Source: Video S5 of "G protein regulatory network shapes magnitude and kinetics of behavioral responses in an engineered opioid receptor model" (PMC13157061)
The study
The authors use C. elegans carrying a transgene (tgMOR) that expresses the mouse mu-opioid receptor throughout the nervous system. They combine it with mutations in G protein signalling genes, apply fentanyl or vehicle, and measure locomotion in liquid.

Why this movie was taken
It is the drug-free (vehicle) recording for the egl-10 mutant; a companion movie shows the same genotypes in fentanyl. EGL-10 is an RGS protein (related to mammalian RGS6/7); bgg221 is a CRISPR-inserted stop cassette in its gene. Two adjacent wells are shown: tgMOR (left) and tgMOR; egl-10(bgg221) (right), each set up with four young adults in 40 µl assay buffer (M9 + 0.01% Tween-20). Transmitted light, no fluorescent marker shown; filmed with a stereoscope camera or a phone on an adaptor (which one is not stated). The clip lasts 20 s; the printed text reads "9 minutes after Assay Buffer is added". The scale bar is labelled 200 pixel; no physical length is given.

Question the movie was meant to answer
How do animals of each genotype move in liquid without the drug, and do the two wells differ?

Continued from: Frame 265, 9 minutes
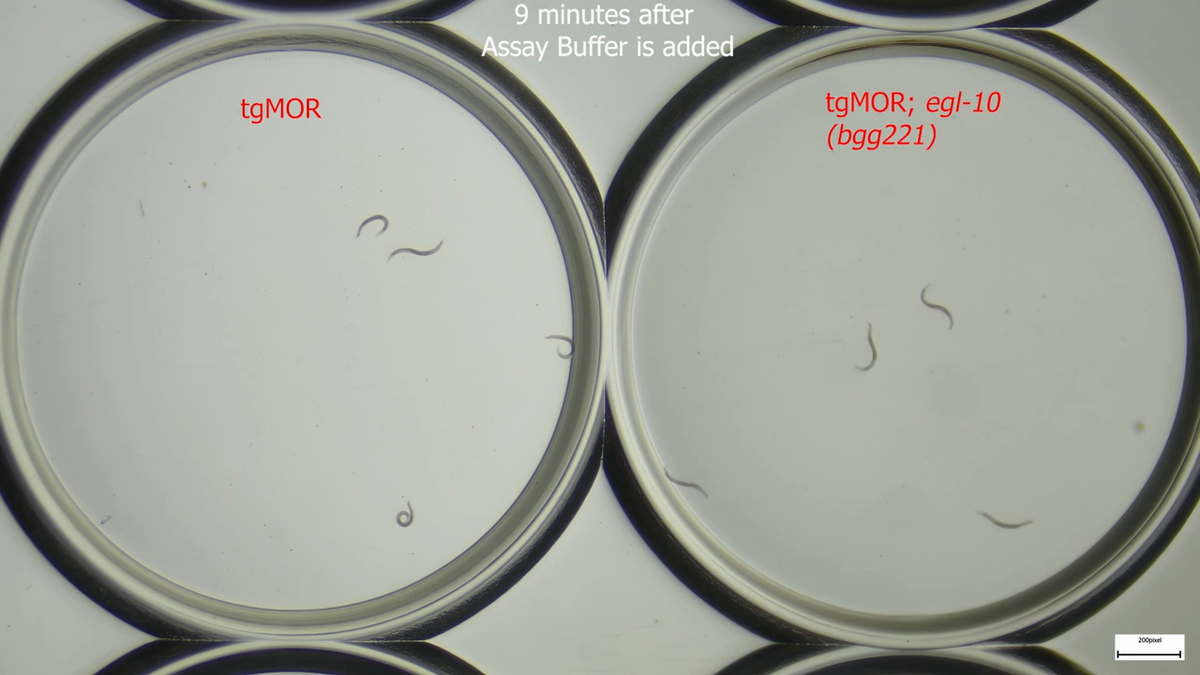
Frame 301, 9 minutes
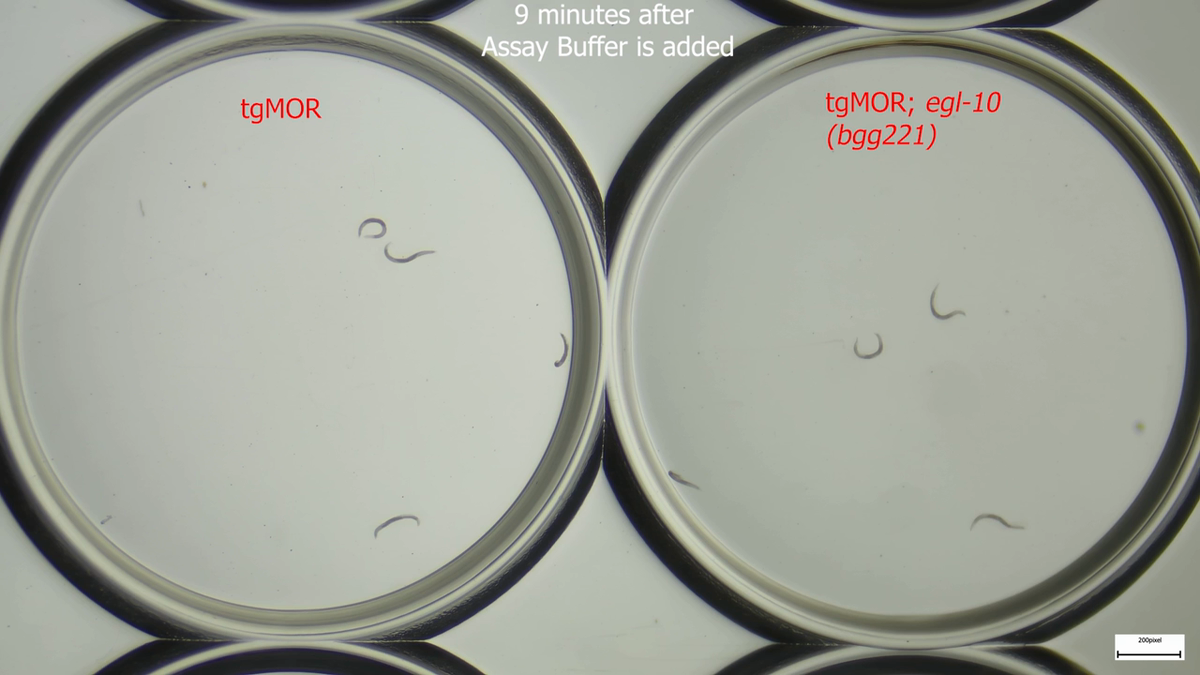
The lowest tgMOR worm ends its prolonged coil: it stays looped for about half the interval, then unwinds through a hook and an S into an arch. Once it leaves the coil, it passes quickly into a new bend, so a long hold need not mean that the motor circuit is failing. The tgMOR worm at the wall likewise opens a tight loop and then reverses its bends.

The formerly long-curled egl-10 animal recovers stronger output than its recent irregular flexing. It deepens and holds a hook, opens through an S and swings into a broad U, so any weakness is intermittent. Its upper neighbour remains slow, nearly straightening from an S before bending into one deep hook. The lower-left worm reverses once, then stops beating and stretches out while its end at the wall folds tightly back on itself, probably the start of a deep bend. The lower-right worm keeps flexing at about 0.53-0.6 s per cycle, faster than the upper-right tgMOR swimmer at about 0.8 s, though more shallowly.

The upper-left tgMOR worm tightens and relaxes a bend on one side without a visible reversal, so incomplete alternation is not specific to egl-10 loss. Excess Go signalling may make drive less steady, but the slower beat here belongs to a tgMOR worm.

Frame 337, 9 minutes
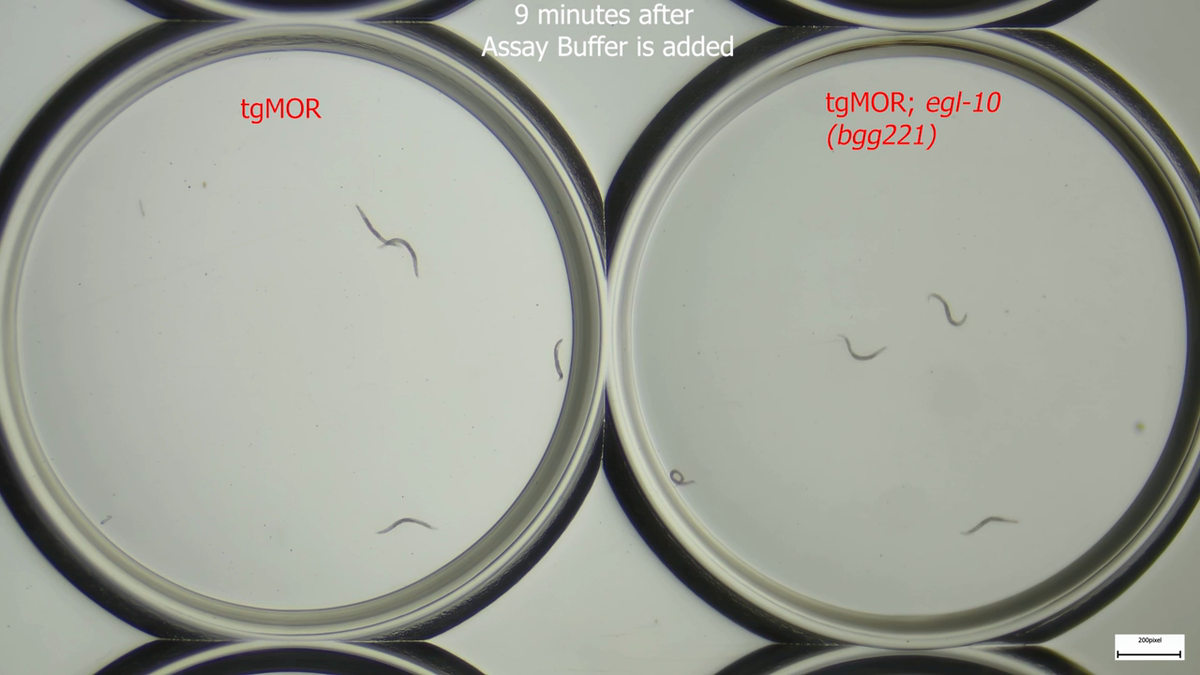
The lower-left egl-10 animal makes its first clear coil: it winds its folded end through a hook into a small closed ring, then holds it for the rest of the interval. Its motor neurons can therefore drive strong one-sided contraction, which weakens the idea that its shallow flexes reflect a fixed limit on muscle drive. Release is not yet seen.

The formerly long-curled egl-10 worm resumes full swimming. It opens its U through an S, then throws bends of about 100-125 degrees to alternate sides every half cycle, at about 0.53 s per cycle. That is as fast as any tgMOR worm here, so its earlier curl and pauses do not reflect a lasting loss of rhythmic drive. Its upper neighbour makes only a slow reversal through successive S shapes, and the lower-right worm keeps flexing shallowly but fast.

The upper-right tgMOR worm coils but opens promptly, while its upper-left neighbour leaves a ring and then stays nearly straight. The two animals meet as this happens, so touch may contribute to the pause. The lowest tgMOR worm completes one slow stroke with a deep U midway. Bend depth and pace therefore vary as much within each well as between them: excess Go signalling has not imposed a common slow or weak state.

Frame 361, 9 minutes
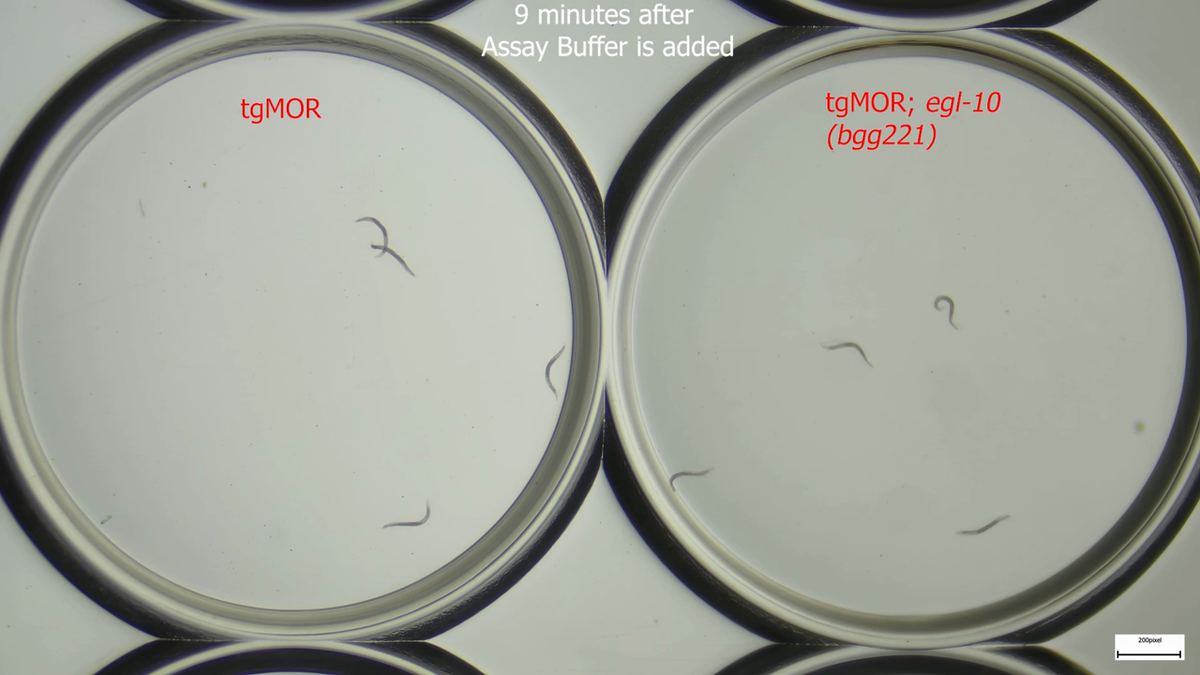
The lower-left egl-10 animal ends its coil, staying ringed for about two-thirds of the interval, then opening abruptly into a hook and a shallow S. All four egl-10 animals have now both coiled and uncoiled, so this circuit can still switch from sustained one-sided contraction to release without EGL-10.

The formerly long-curled egl-10 worm keeps swimming strongly: it swings from a U to the opposite bend, back to a U and over again in about 0.53 s per cycle, slightly faster and with deeper bends than the lowest tgMOR swimmer, which takes about 0.6-0.67 s. Excess Go signalling has therefore not fixed this animal in a slow or weak state. Its upper neighbour instead slowly deepens an S into a tight hook, and the lower-right worm makes only shallow flexes at a similar fast pace.

The tgMOR worm at the wall completes one full reversal. The upper pair stay crossed or in contact while still bending; the upper-left one leaves its straight pause, then holds an arch. Contact may disturb their rhythm, making them poor pace references here. The egl-10 animals span a wider range than a uniform slowing would give, so uneven output between individuals remains the better description.

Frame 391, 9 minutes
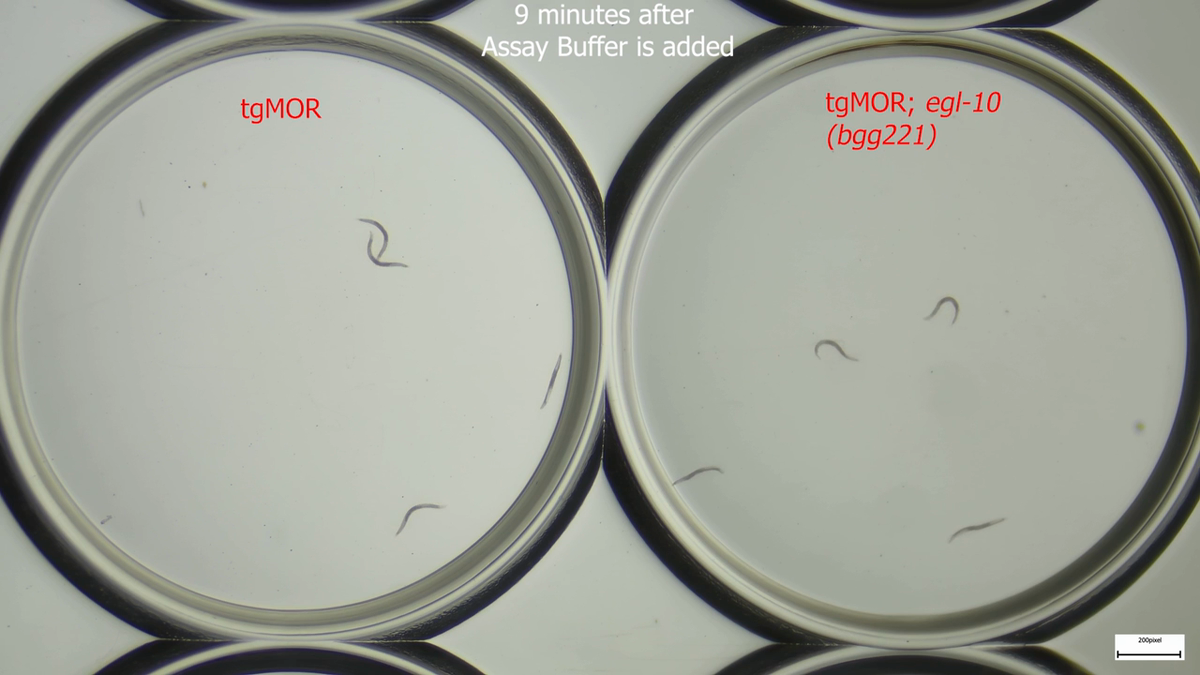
Three of the four egl-10 motor circuits are now in clearly different states, so losing EGL-10 does not impose one uniform level of output. The formerly long-curled worm beats steadily, swinging from an arch to a U, back, and over again in about 0.6 s per cycle, matching the lowest tgMOR swimmer and bending more deeply. Its upper neighbour holds a tight hook for most of the interval, probably through sustained one-sided contraction, then opens into a broad arch without a visible reversal. The lower-right worm makes only faint flexes around a nearly straight body. The lower-left one, just out of its coil, throws one deep arch on its own and then nearly straightens with a slight opposite bend, so it can still make a large bend.

The tgMOR worm at the wall also stops: it reverses its bend once and returns, then stays nearly straight, again possibly because of contact. The upper tgMOR pair keep bending while crossed, so touch does not silence their motor circuits.

Excess Go signalling could make drive intermittent rather than slow each beat, but pauses occur in both wells. Without counts from more animals, a drug-free difference remains unproven.

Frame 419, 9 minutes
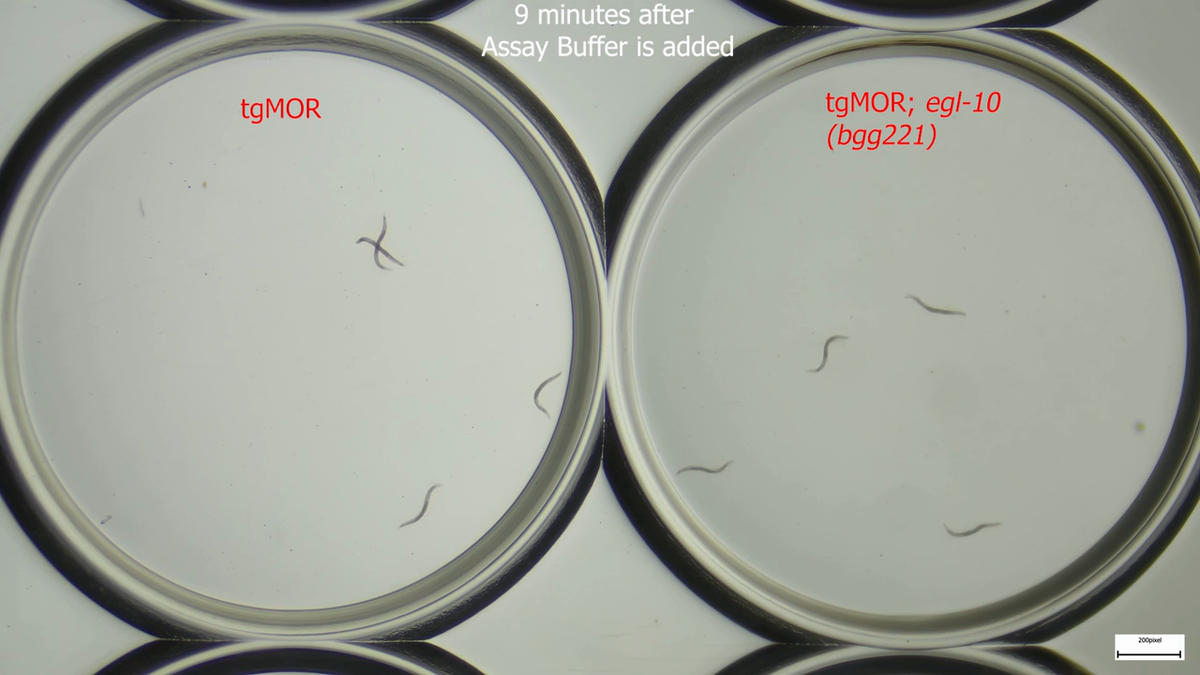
The tgMOR worm at the wall restarts its swimming rhythm: from nearly straight, it bends one end, swings to the opposite side and returns to a broad C as it moves slightly clear. Its stop was therefore a pause, possibly prolonged by contact. The upper pair keep bending while crossed.

Active egl-10 motor circuits keep a similar beat. The lower-left worm goes from arch through a slight opposite bend to arch again, taking about as long as the lowest tgMOR swimmer, but with less curvature. The lower-right worm also makes repeated shallow flexes, slightly stronger than before. The formerly long-curled worm reverses from arch to shallow U and back, then tightens into a hook and releases it promptly into an S. Its upper neighbour flexes twice toward the same side before nearly straightening.

In these worms, EGL-10 loss more plausibly affects bend depth or regularity than pace, perhaps because excess Go signalling trims transmitter release. Individual variation remains an alternative.

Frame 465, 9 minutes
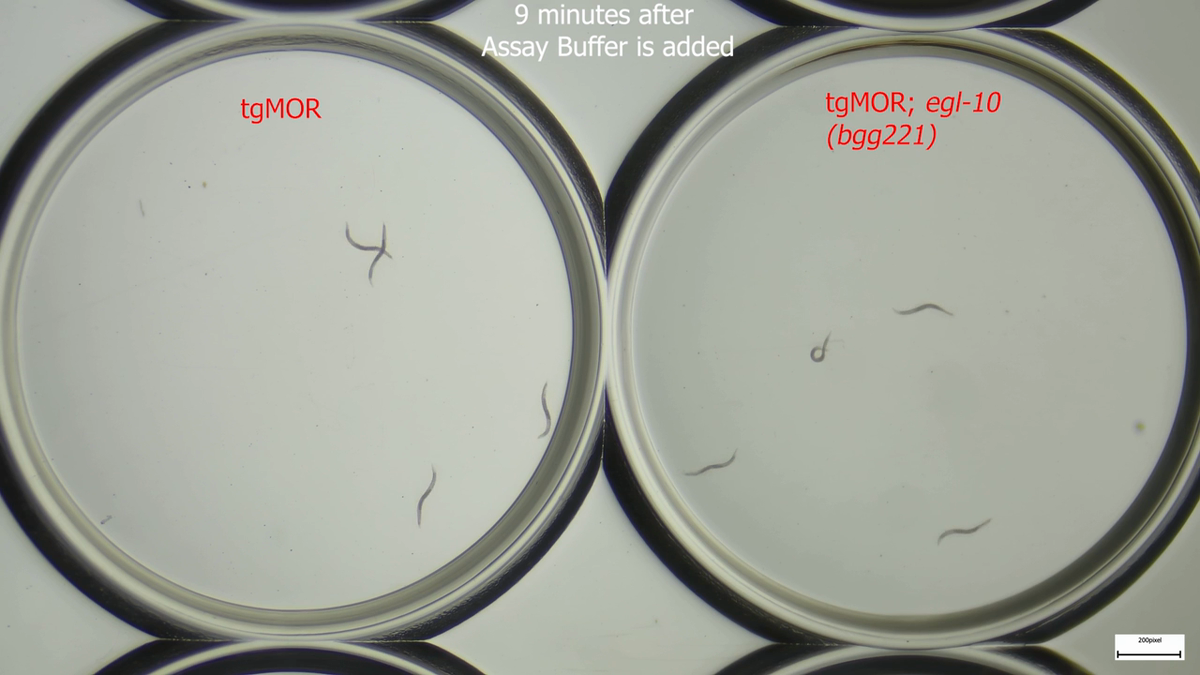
The formerly long-curled egl-10 worm leaves swimming for another deep turn: it nearly straightens, hooks, closes into a ring and stays closed for about half the interval, then lets one end out. Sustained one-sided body-wall contraction probably holds the coil, and the protruding end suggests it is starting to release.

Its upper neighbour has recovered from several seconds of slow output, repeatedly alternating between an arch and a nearly straight or oppositely curved body in about 0.57 s per cycle. Slow output in this animal was therefore a reversible state rather than a fixed effect of losing EGL-10. Both lower egl-10 worms also beat steadily, at about 0.53-0.67 s per cycle.

The lowest tgMOR worm swings one end from side to side for two to three cycles of about 0.6 s each. Its bends are only slightly deeper than those of the three swimming egl-10 worms, so active motor output is closely matched in the two wells here. The tgMOR worm at the wall flattens and then bends again, so damped bends also occur with EGL-10 intact, possibly from contact. The upper pair still bend while crossed. Nothing here shows weaker egl-10 drive beyond the one animal's coil.

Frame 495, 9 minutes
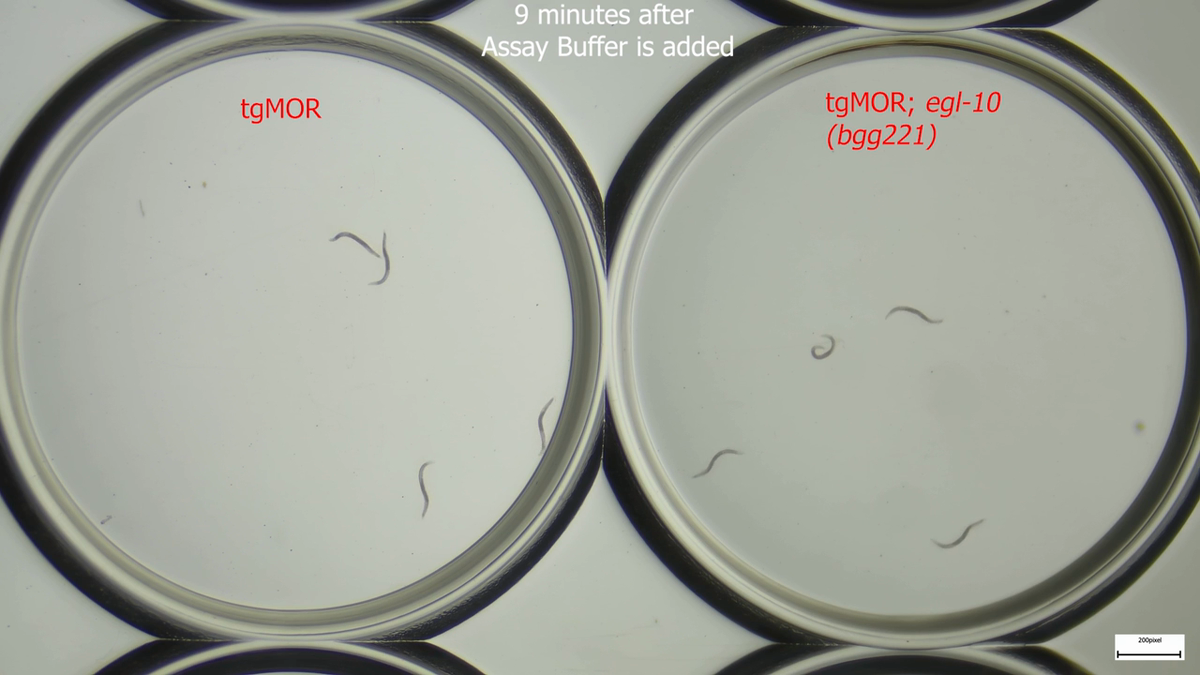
The motor circuits in both wells settle into closely matched beats, which argues against drug-free slowing of active strokes without EGL-10. All four tgMOR worms return to similar shapes after about two-thirds of the interval, including the animal at the wall, whose earlier flattening was therefore temporary. The upper tgMOR pair keep this rhythm while crossed, so contact is not disrupting it now.

Both lower egl-10 worms repeat on about the same schedule, near 0.6 s per cycle, though more shallowly, and the upper one recurs slightly sooner, with one deep U.

The formerly long-curled egl-10 worm is doing two things at once. One end stays coiled until it loosens late, while the free part swings out, in, out and in again at about 0.67 s per cycle, the pace of its swimming neighbours. Its rhythm generator is therefore still running, and the coil is a one-sided contraction added at the other end rather than a stop of the whole motor program. In crawling worms, coiled turns likewise combine the body wave with a curvature pulse at the head (PMC5030097). Excess Go signalling may affect bend depth or time in coils, but individual variation could explain both.

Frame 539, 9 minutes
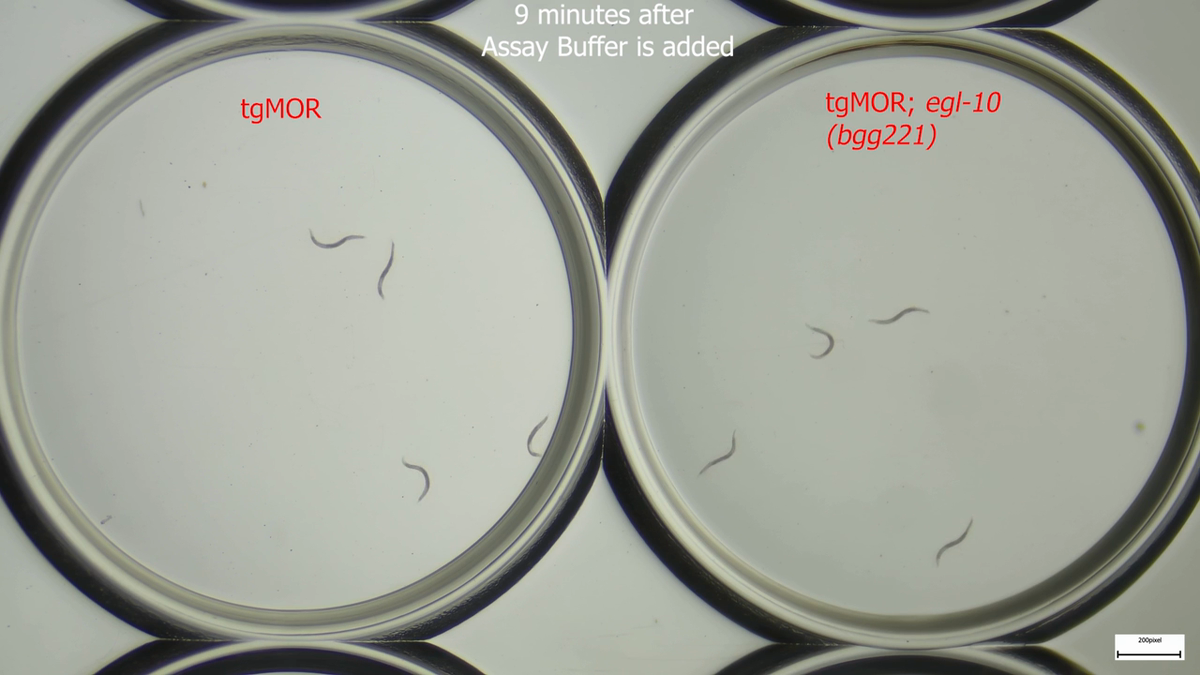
The formerly long-curled egl-10 worm turns its prolonged coil back into swimming. The coiled end unrolls to a hook and then to a small curl, while the rest of the body keeps swinging: into a nearly closed C, out until almost straight, into a C again, then open. Successive inward swings come about 0.67 s apart, so these are swim strokes superimposed on a shrinking curl rather than a second coil and release. The rhythm thus continued through the turn, and what faded was the one-sided contraction.

In the tgMOR well, the upper pair separate as the left animal swims away. Both alternate arch and opposite bend for about two cycles, much as they did while crossed, so touch was neither driving nor damping their beat much. The lowest and wall animals also keep reversing.

The upper egl-10 worm reverses at a similar pace throughout, including one deep arch. The lower-left stays shallow, while the lower-right makes one fuller U among otherwise slight strokes. The two lower animals bend through about 100 degrees peak to peak, less than the tgMOR swimmers. Excess Go signalling could make bend depth less consistent, but individual variation remains an alternative.

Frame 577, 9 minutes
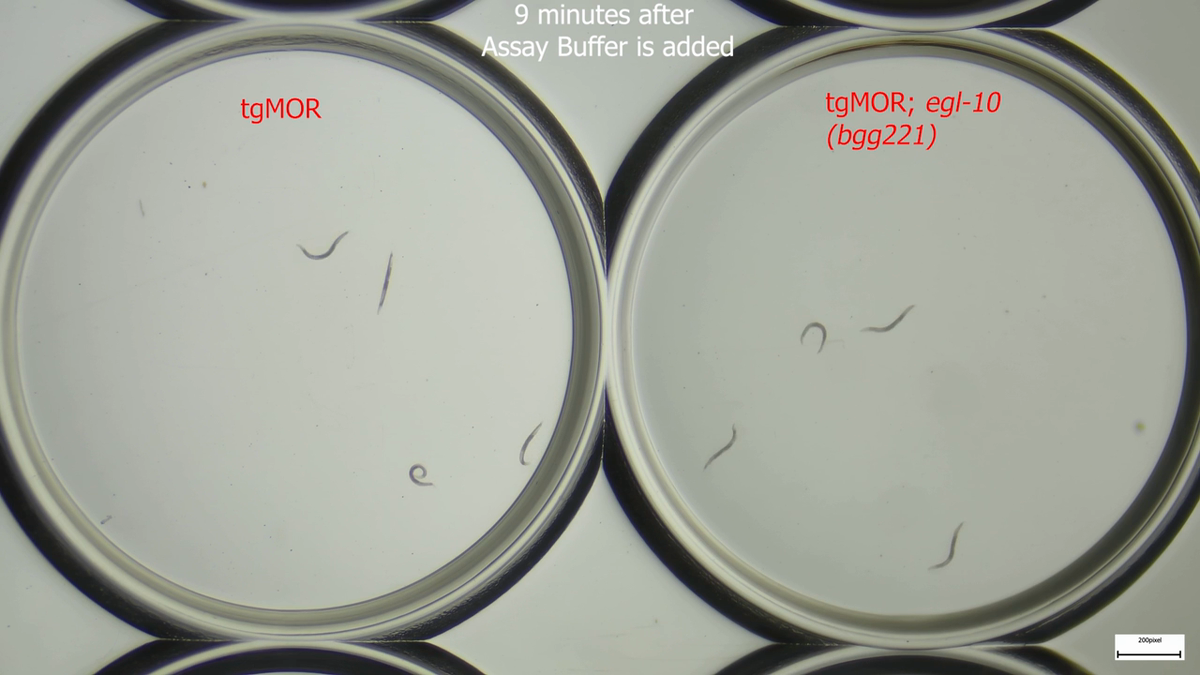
One animal in each well now swaps state: the formerly long-curled egl-10 worm is swimming rhythmically, while the lowest tgMOR worm coils. The egl-10 animal swings from a C through a more open S and hook and back, completing about two cycles at roughly 0.63 s each, still biased towards one side. Its motor circuit can therefore regain full alternation after a prolonged coil, which argues against EGL-10 loss leaving it unable to restart.

The lowest tgMOR worm bends to the opposite side, closes into a ring with one end out, and stays there for about half the interval, probably through sustained one-sided contraction. The tgMOR worm at the wall also folds into a tight U, but opens and reverses within about a quarter of a second. The upper-right tgMOR worm makes one reversal and then stays nearly straight; its shortened outline late on could hide bending out of the focal plane.

The upper-left tgMOR and upper egl-10 worms keep matching pace, each completing about two cycles. Both lower egl-10 worms continue their shallower beats at the same pace. Excess Go signalling may still reduce bend depth, but coils and lulls clearly occur with EGL-10 intact.

